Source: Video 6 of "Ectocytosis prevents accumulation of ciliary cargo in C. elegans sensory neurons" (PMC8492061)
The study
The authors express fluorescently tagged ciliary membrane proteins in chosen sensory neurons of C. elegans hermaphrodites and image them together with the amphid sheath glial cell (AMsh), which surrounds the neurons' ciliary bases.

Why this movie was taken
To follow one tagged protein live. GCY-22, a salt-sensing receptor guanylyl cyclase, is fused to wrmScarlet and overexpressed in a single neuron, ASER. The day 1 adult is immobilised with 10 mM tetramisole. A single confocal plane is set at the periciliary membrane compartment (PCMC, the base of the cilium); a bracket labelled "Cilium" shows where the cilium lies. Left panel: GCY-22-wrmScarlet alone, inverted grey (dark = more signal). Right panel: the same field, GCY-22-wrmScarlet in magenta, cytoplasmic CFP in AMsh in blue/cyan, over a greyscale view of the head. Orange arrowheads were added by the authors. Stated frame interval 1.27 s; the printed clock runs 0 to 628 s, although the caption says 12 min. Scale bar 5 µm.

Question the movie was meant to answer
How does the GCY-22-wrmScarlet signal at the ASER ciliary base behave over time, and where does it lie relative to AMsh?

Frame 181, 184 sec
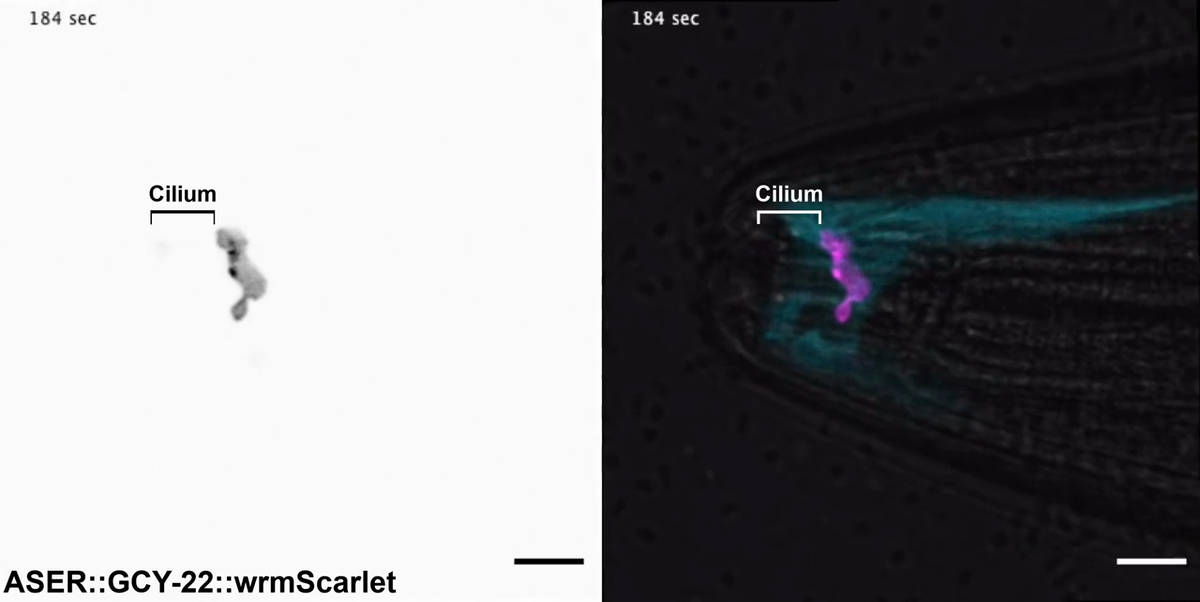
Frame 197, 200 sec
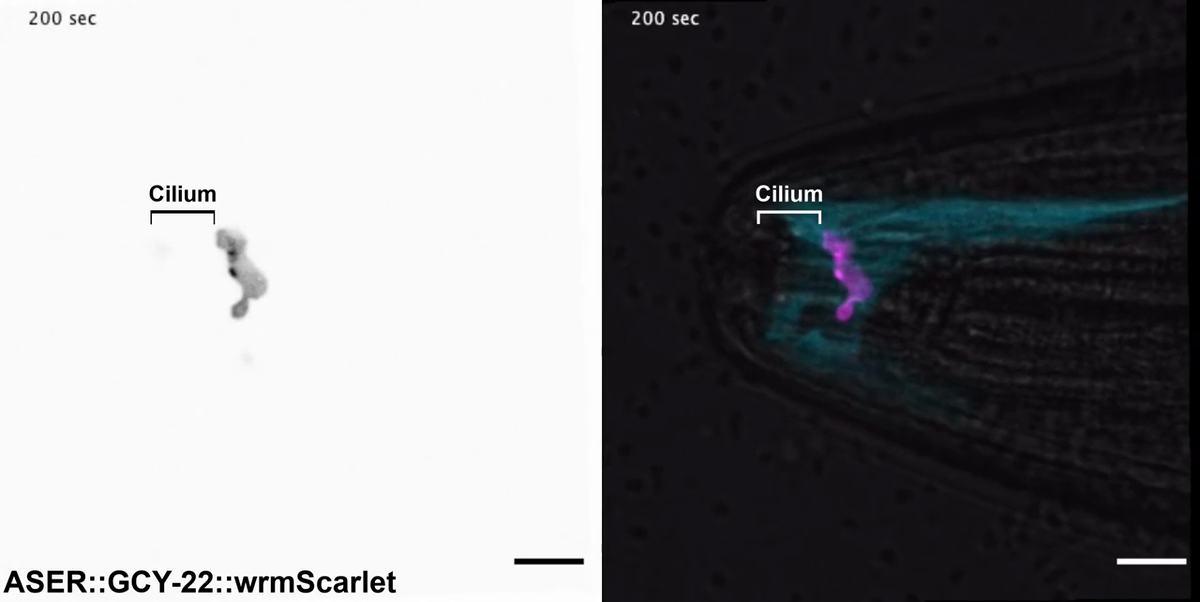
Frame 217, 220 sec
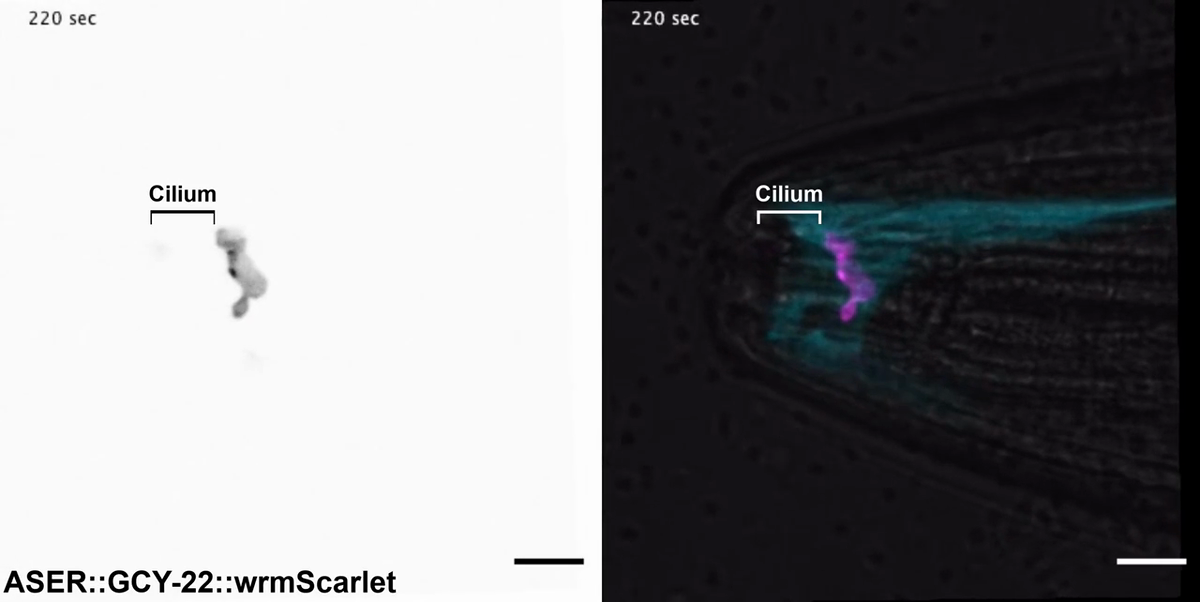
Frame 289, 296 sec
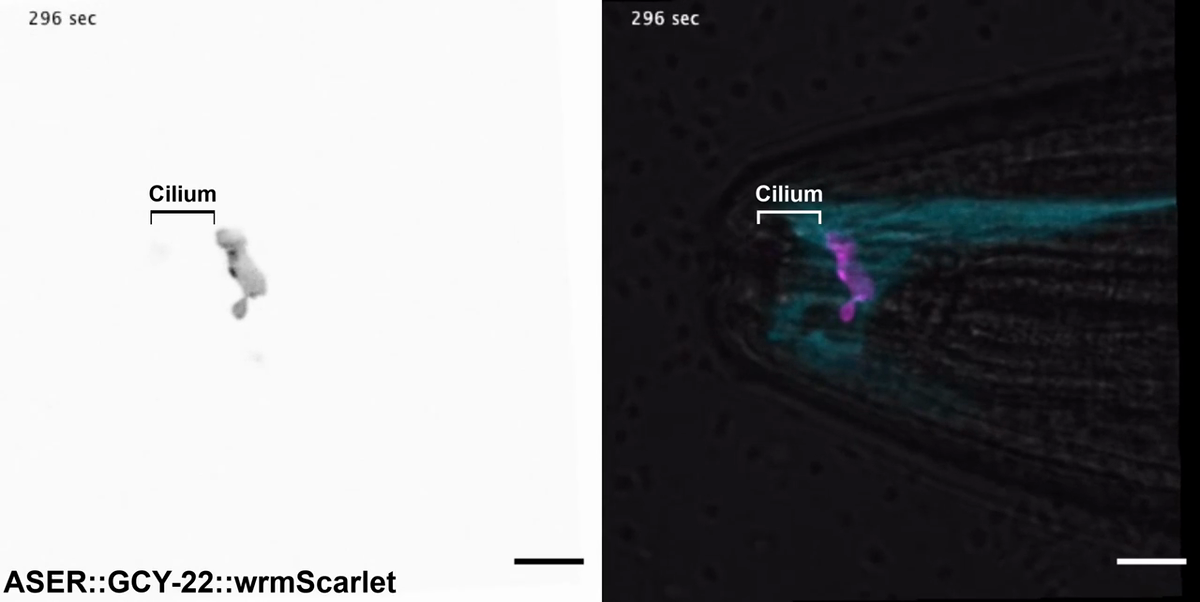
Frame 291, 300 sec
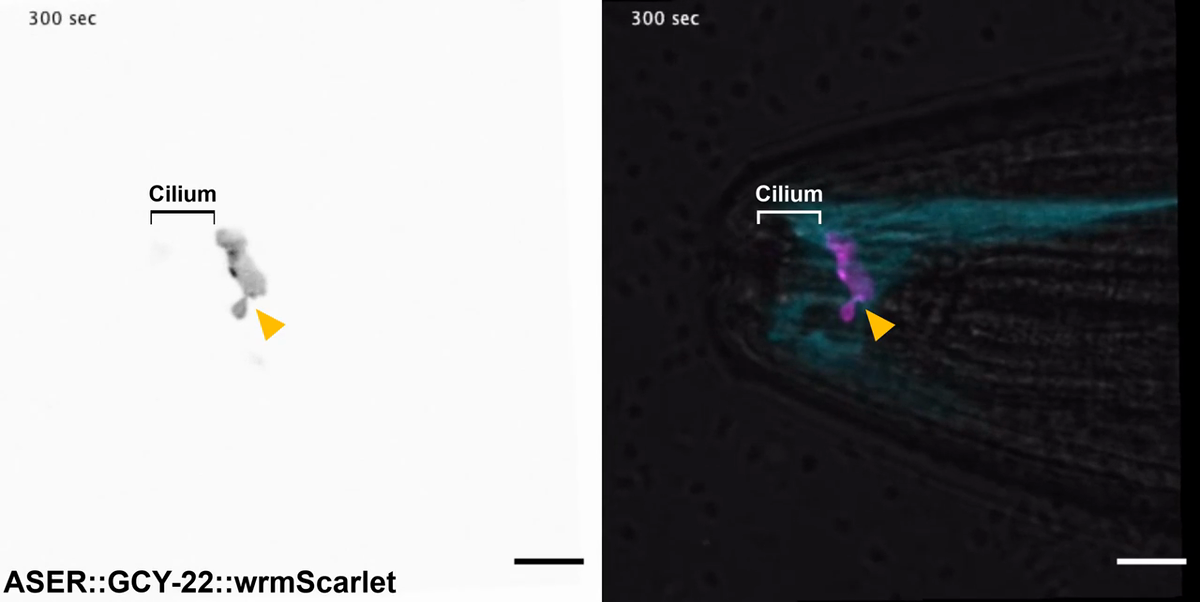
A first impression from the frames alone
Second separation at the same site after minutes on a narrow neck, unlike the first. Frames: the bulb stays on a narrow neck for minutes, the neck loses signal in one step (about 244-268 s), holds, then gives way to a gap at about 340-356 s that clears and widens. The first neck parted within seconds of constricting. Inference: one specialised shedding site with two kinetic regimes, where narrowing alone is not enough and an extra trigger (tension, scission machinery, glial pull) sets the timing. Repeat release from one site suggests a hot spot facing the AMsh pocket.

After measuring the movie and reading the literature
A slow pinch-off beside a fast one
In one worm, a bulb at the base of a sensory cilium stayed on a thin neck for over five minutes before a gap opened, but the earlier quick release came from the bulb's tip, not the same neck, and the bulb later drifted back to its parent.

A salt-sensing neuron sheds membrane from the base of its cilium beside the glial cell that swallows it. The first reader saw two releases and proposed one specialised site working in two modes. The slow release is real (1 of 2 releases, one animal). The shared site is not. Membrane continuity, glial force and scission machinery cannot be tested in this film.

At the start the protrusion has two constrictions in series: a neck joining the ciliary base to a forked bulb, and another near the bulb's tip. The tip fragment is joined at frame 16 and gone by frame 20, about 15 s, while the proximal neck stays intact. How fast that was is unknown, because constriction may predate the film, and new images come only about every 3 s.

The proximal neck is about 0.5 µm wide, near the optical limit, from frame 1. Its relative signal is steady for about 240 s, peaks, roughly halves by 272 s, stays low to about 320 s, climbs back near baseline by 339 s, and collapses by 356 s. The recovery speaks against a lasting step. Bulb and base brightness are steady, so bleaching is excluded. Focus is not: my check missed a visible vesicle jump at frame 387, and the same vesicle flashes during the step.

The gap then widens to 1.12 µm at 459 s, closes to 0.22 µm at 556 s, merges at half-maximum in samples at 568-599 s, and is 0.29 µm at 615 s. The bulb remains where glial label is lower. The paper says vesicles move toward the glial cell body as soon as scission occurs; this one does not here. It was either cut free and drifted back, or stayed on an unseen tether. Blur could also mimic contact.

The delay itself is covered by the authors: releases marked at 4 s and 348 s, a narrowing tubule, and a few seconds to a few minutes up to scission. Attached protrusions appear with impaired glial dynamin, and exophers can stay attached when engulfment is faulty. No neck lifetimes are plotted in the figures opened.

Two events at two necks cannot establish two regimes, a hot spot or a trigger. None of five other movies, viewed as sparse sheets, resolves a comparable basal neck. What remains is a caution from one bulb: a gap in one plane is weak evidence of completed scission. Volumetric imaging with a cytoplasmic marker and bleaching across the neck would settle it.

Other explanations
1. One specialised site with two regimes plus an extra trigger (reader's view; about 5%). For: different latencies, and a neck that persists without measurable narrowing. Against: 2 releases at 2 different necks, first duration left-censored.
2. The second bulb stayed on a tether below detection (about 30%; overlaps the best reading up to 340 s). For: it moves only about 1.1 µm, is beaked toward the PCMC at frames 460-511 and returns to apparent contact, unlike the described retrograde departure; it lies where CFP is lower than in the AMsh lobe (33-41 against 55-63 grey levels around it after 356 s). Against: signal between them reaches background, saddle 0, at about 432-480 s; a free bulb in a small space could drift back.
3. Neck moving or tilting out of the single plane (about 30% for the half-step, about 10% for the gap). For: partial recovery by 339 s, vesicle focus flash at 265 s, no valid focus test. Against: bulb and PCMC intensity steady; 2 AU pinhole.
4. AMsh pulling or phagocytic scission sets the timing (cannot tell). Glial DYN-1(K46A) leaves attached protrusions, but nothing in this film times glial action to 250 or 345 s.

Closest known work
Nearest: PMC8492061 (source, opened): same two releases, variable time to scission, tubule narrowing. Left as new: only that the two breaks are at different necks and that the second bulb returns, in 1 movie.
PMC10023159 (opened): exophers remain attached during early engulfment, and more stay attached with reduced ARF-6 or hypodermal PPK-1; delayed release again, different cell and scale.
PMC8079151 (opened): AFD fragments separate at 0.8±0.3 per min and are engulfed by AMsh; no neck lifetimes in passages read.
PMC12633741 (opened): PI(4,5)P2 alters shedding from the ciliary base; no neck timing in passages read.
PMC6080951 (search abstract only): ESCRT-III leaves about 20 s before HIV-1 bud scission.
PMC9536838 (search abstract only): germ-cell lobes taken by neighbours.
Lobo et al. 2025 preprint (named) was not opened and may contain more.

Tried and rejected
Same-site release: rejected by saddle tracing and image strips. Global bleaching as cause of the half-step: rejected by steady PCMC and bulb. CFP-panel correlation and shift as a focus test: withdrawn, since it did not register the visible vesicle jump at frame 387; frames 31, 290 and 393 are only the arrows appearing or going, and the stack may already be registered (moving borders). Fixed-row minimum discarded for necks. FWHM after separation is not meaningful. The tip-neck profile integral was not used: its profile window included neighbouring signal. Identity of the vesicle seen from frame 387 with the first fragment is likely by position but unproved. One script ran out of memory.

